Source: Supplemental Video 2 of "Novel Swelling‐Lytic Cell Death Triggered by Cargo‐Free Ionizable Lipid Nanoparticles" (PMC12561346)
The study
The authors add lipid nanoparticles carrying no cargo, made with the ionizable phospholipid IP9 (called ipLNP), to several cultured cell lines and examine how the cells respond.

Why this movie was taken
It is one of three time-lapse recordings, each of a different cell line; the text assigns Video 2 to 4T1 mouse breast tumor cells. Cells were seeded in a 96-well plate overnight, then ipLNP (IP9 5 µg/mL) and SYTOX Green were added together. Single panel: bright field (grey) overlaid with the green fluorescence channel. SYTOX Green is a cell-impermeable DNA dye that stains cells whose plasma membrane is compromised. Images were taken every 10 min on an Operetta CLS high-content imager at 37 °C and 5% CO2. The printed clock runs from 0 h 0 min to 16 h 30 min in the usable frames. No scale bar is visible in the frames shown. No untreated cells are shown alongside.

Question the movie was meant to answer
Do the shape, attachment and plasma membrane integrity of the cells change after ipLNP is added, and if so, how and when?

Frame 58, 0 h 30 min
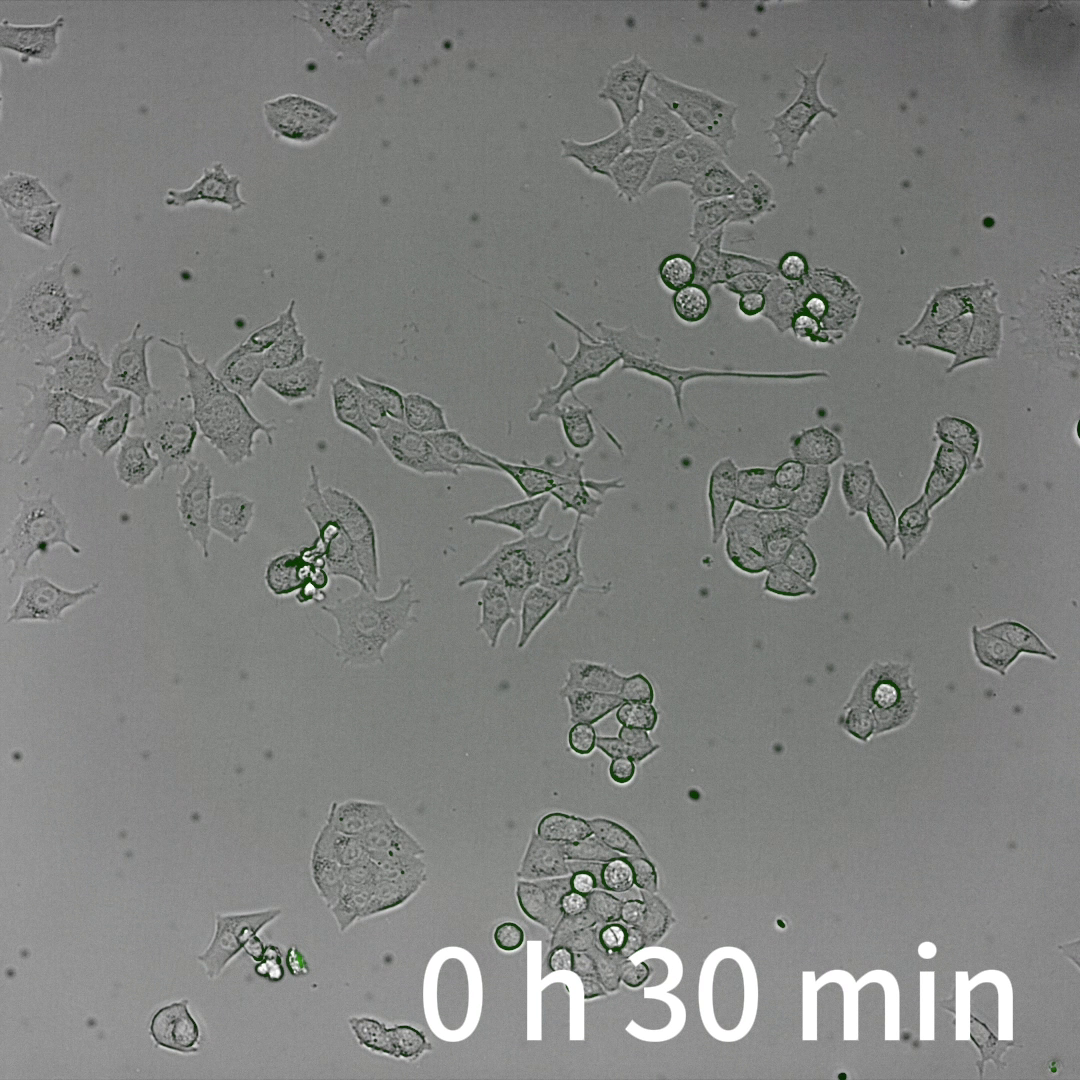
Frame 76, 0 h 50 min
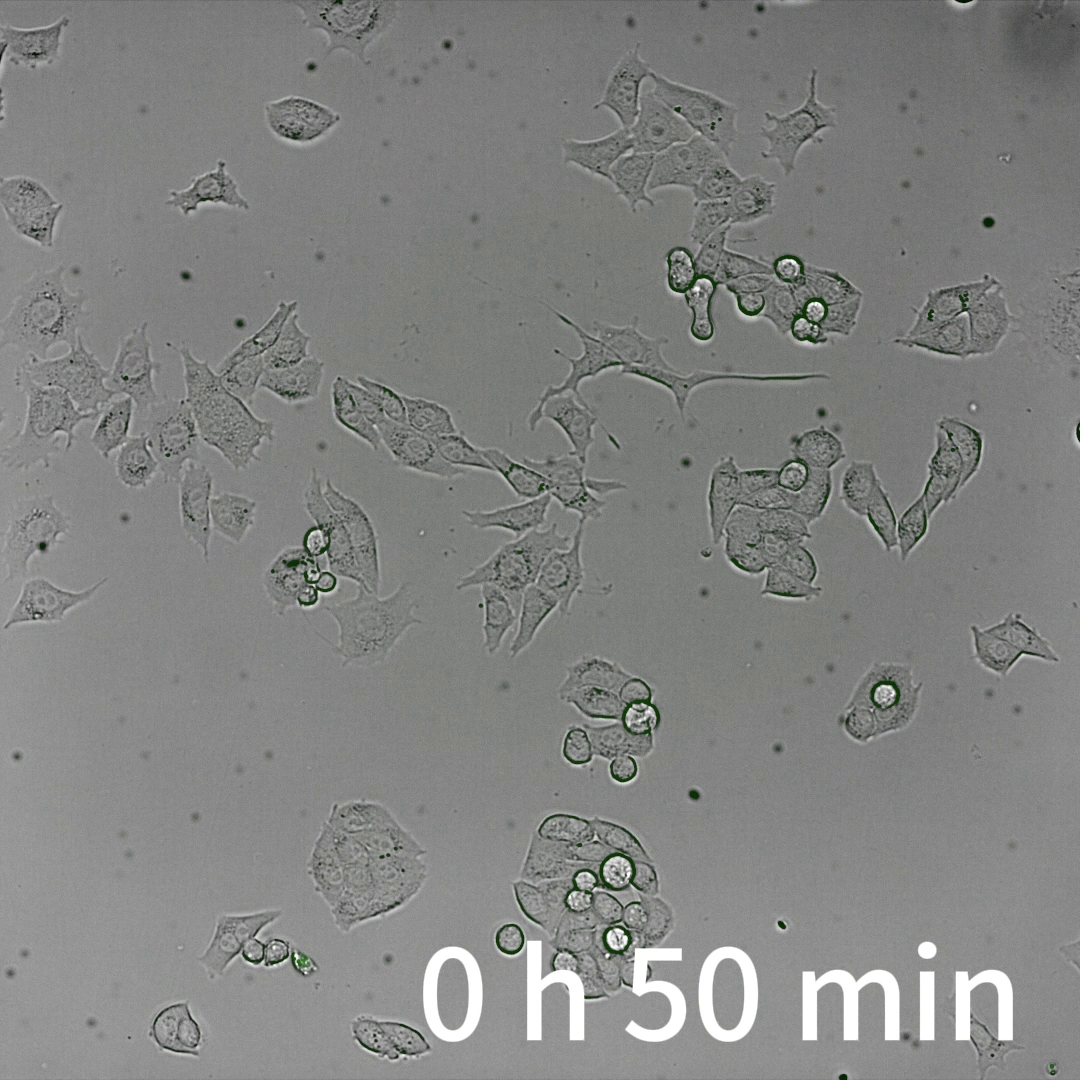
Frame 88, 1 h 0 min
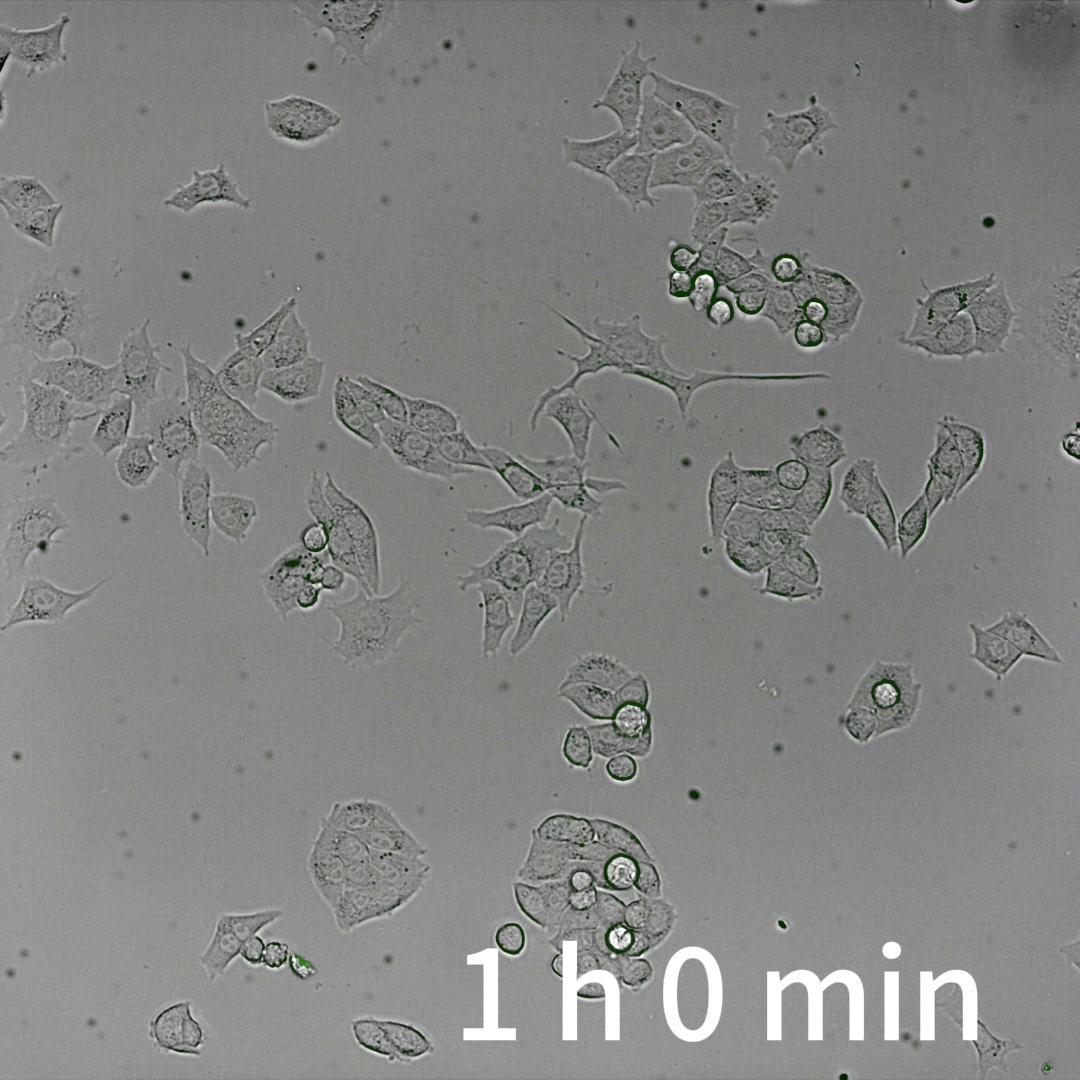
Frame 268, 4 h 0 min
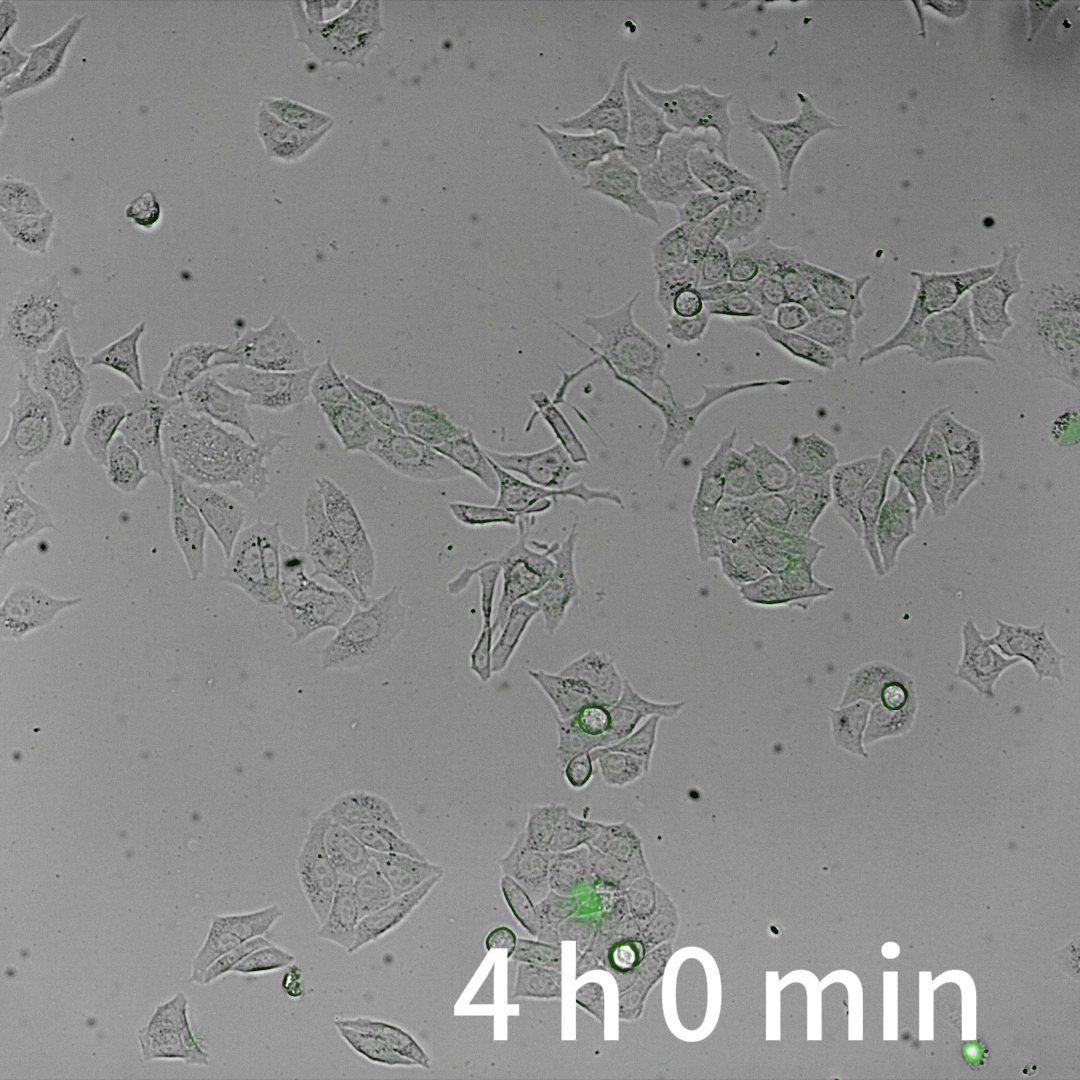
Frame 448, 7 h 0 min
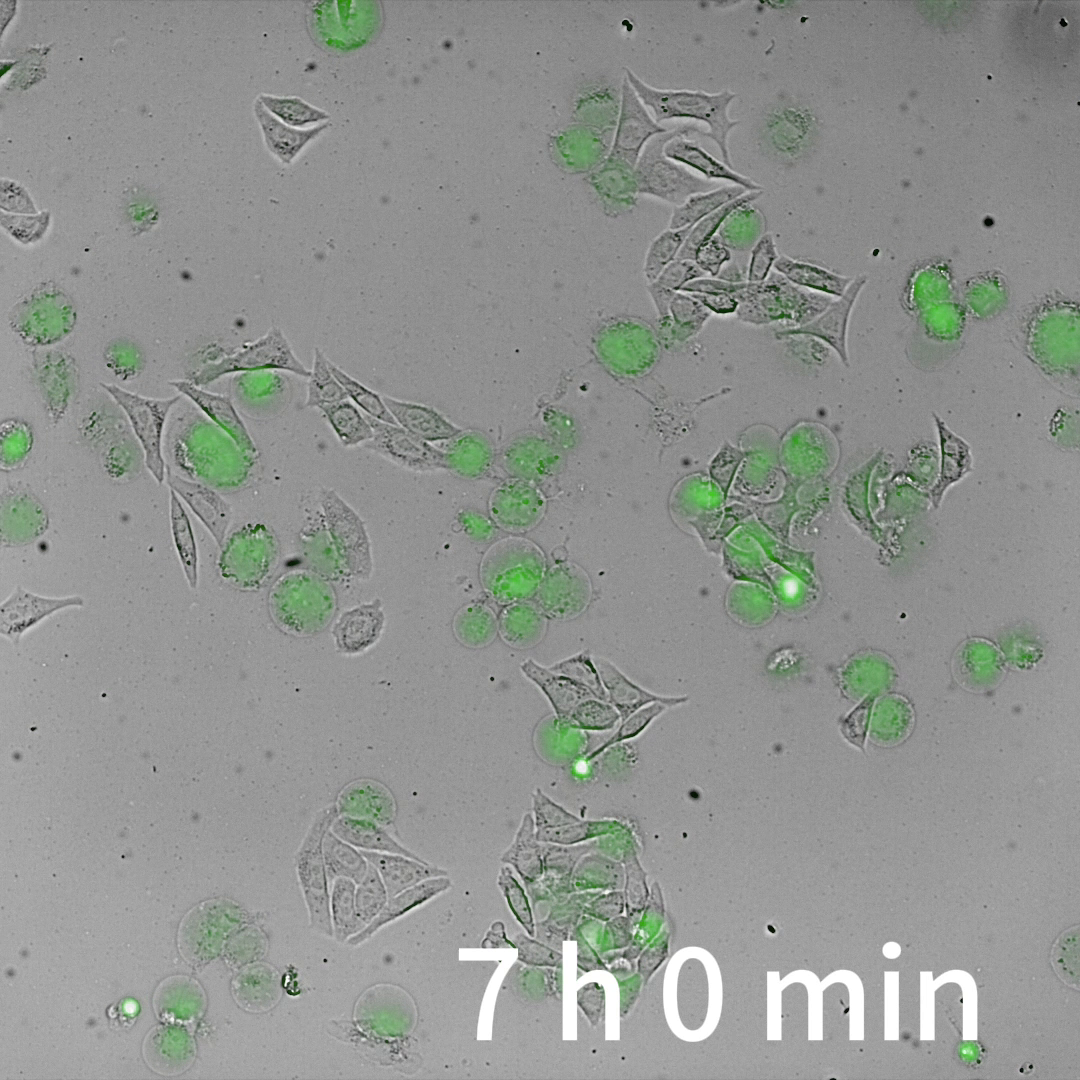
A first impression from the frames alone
Faint SYTOX Green rises slowly in cells that are still spread, up to about three hours before abrupt lysis. The kymograph shows a weak signal building from about 3 h inside the right-hand central cluster while its cells keep flat outlines, then a separate abrupt jump near 6 h. The lower-left sheet stays dark over the same time. A graded, non-lethal phase before an all-or-none phase could mean dye carried into endosomes with particles, transient plasma membrane lesions that are repaired, or dye reaching cytosolic or mitochondrial nucleic acid. If real, it marks which cells are already affected long before they die. Out-of-focus light or autofluorescence remains possible.

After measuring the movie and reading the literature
Faint green in some cells before they burst
In this single film of 4T1 cells given empty lipid nanoparticles, 18 of 65 cells that could be measured cleanly gained a faint green signal between about three and four and a half hours while mostly still flat, typically hours before bursting, but its strength did not tell which cells burst first and its cause is untested.

First, what is missing: there is no untreated, dye-free or lysosome-marked 4T1 movie. That the faint green is SYTOX, and that the nanoparticle causes it, is therefore untested. The claim that it marks which cells die early was tested and not supported.

The faint phase itself is real in a minority of cells. The overlay shows green more readily over dark pixels, so I compared pixels of equal grey. The central cluster, pair and chain rise after about 180 min, to around 3 units or more by 260 min; the upper island rises less; the lower-left sheet, and a pair of cells as central as the cluster, do not. In a fixed window, 18 of 65 cells with no lit neighbour rose by more than 1 unit and 8 by more than 2, against none of 150 cell-free discs. Eighteen is an upper figure, because some of those discs contain dark rims, vesicles or a neighbour's glow. Cells without detectable signal may still have some that the display hides.

The rise begins well before bursting: in 30 cells with no lit neighbour at onset the lead was 50-410 min, median 180. The cluster and pair keep flat outlines over this period. The later jump looks separate, although part of its sharpness comes from defining lysis by a threshold.

Where the green sits is less uniform than I first wrote. In three of four measured cells it is granular and beside a darker nucleus; in the fourth the contrast fades, and at least two others have green over the nuclear area. This leaves room for a slow membrane leak. In sonoporated cells, however, nuclear SYTOX starts to rise about a minute after entry, faster than in the clearest cells here. Dye in endolysosomes fits the paper's finding of labelled particles in lysosomes and lost acidity, in CT26. Autofluorescence also fits.

Signal strength does not order the deaths: rho -0.09 in 88 events, and -0.13 in 65 clean cells. B16F10 shows no such phase at matched grey, and DC2.4 dies too fast to tell.

The paper does not report it. Figure 4c shows this field at 100, 400 and 1000 min, skipping the phase; the supplement's pictures could not be displayed. Cytosolic before nuclear SYTOX is already known. What would be new is the hours-long duration in ipLNP-treated 4T1 cells, pending a dye-free control.

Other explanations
Endogenous green fluorescence (flavin, oxidised lipid), 25%. For: perinuclear, paper reports ROS and lipid peroxidation, though in other lines; stress-raised autofluorescence known (abstract only). Against: absent in B16F10, where ROS also rises, different cells and exposure. Untested.

Small or repaired plasma membrane lesions admitting SYTOX, 25%. For: cytosolic SYTOX precedes nuclear SYTOX after sonoporation; nuclear contrast shrinks in the right chain cell; green over the nucleus in at least two cells. Against: in that paper the nucleus starts to rise after about 1 min, while the pair and cluster nuclei stay dark for at least 30 min.

Dye on mitochondrial nucleic acid or leaked DNA, 7%. Pattern compatible, no marker.

Optics or display alone, 3% for the cluster, pair and chain. Against: matched grey, equal-radius dark cells, background discs 0 of 150. For, in part: the blend makes rims and dark vesicles look green and inflates the count, and the lower-left sheet is paler (grey 142-150 vs 113-125), so its darkness is a weak control. Dead-neighbour glow contaminated 17 of the 47 rises in the first analysis.

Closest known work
Nearest: PMC5574961 (passages opened). Same: SYTOX Green cytosolic before nuclear in single living cells; endocytosis named as a further entry route. Differs: ultrasound, seconds to minutes, nucleus then fills. Left as new: an hours-long faint phase in some ipLNP-treated 4T1 cells, if the signal is dye.
PMC12561346 (source, passages and figures 1, 2, 4, 5, 7 opened): same movie, only late diffuse SYTOX reported.
PMC8720079 (passages opened): gradual GSDME pores and a sublytic phase before SYTOX Blue nuclear staining; other stimulus and dye.
PMC5805760 (passages opened): some impermeant viability dyes enter live cells by transporters; SYTOX Green not in its list.
PMC12217163 and PMC6092379: abstracts only.
Search covers titles and abstracts only.

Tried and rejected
Went against the claim:
- Signal at 240 min vs lysis time, 88 events: rho -0.09, p 0.41; partial on bright field and radius -0.06; inner 64 only -0.25, p 0.047 uncorrected. Excess above 2.5 (15) vs below 0.7 (48): median lysis 370 vs 415 min, p 0.16. Fixed-window rise vs lysis, 65 clean cells: rho -0.13, p 0.29. Signal 30 min before lysis: rho +0.22, p 0.042, opposite direction and biased by clock time and lit neighbours.
- F at 240 min correlates with darker bright field (rho -0.56) and with distance from centre (-0.26): dark pixels reveal more green.
- Onset vs lysis rho 0.32, p 0.03, biased by longer observation of late-dying cells. So neither a clock-timed nor a death-timed onset is established.
- First lead estimate (47 of 76) contained 17 with lit pixels nearby.
- Nuclear sparing not general.
Rejected methods: raw excess; full-frame decoded maps of the other movies, dominated by dark rims. One script failed for Video 3 and was redone with a brighter window.

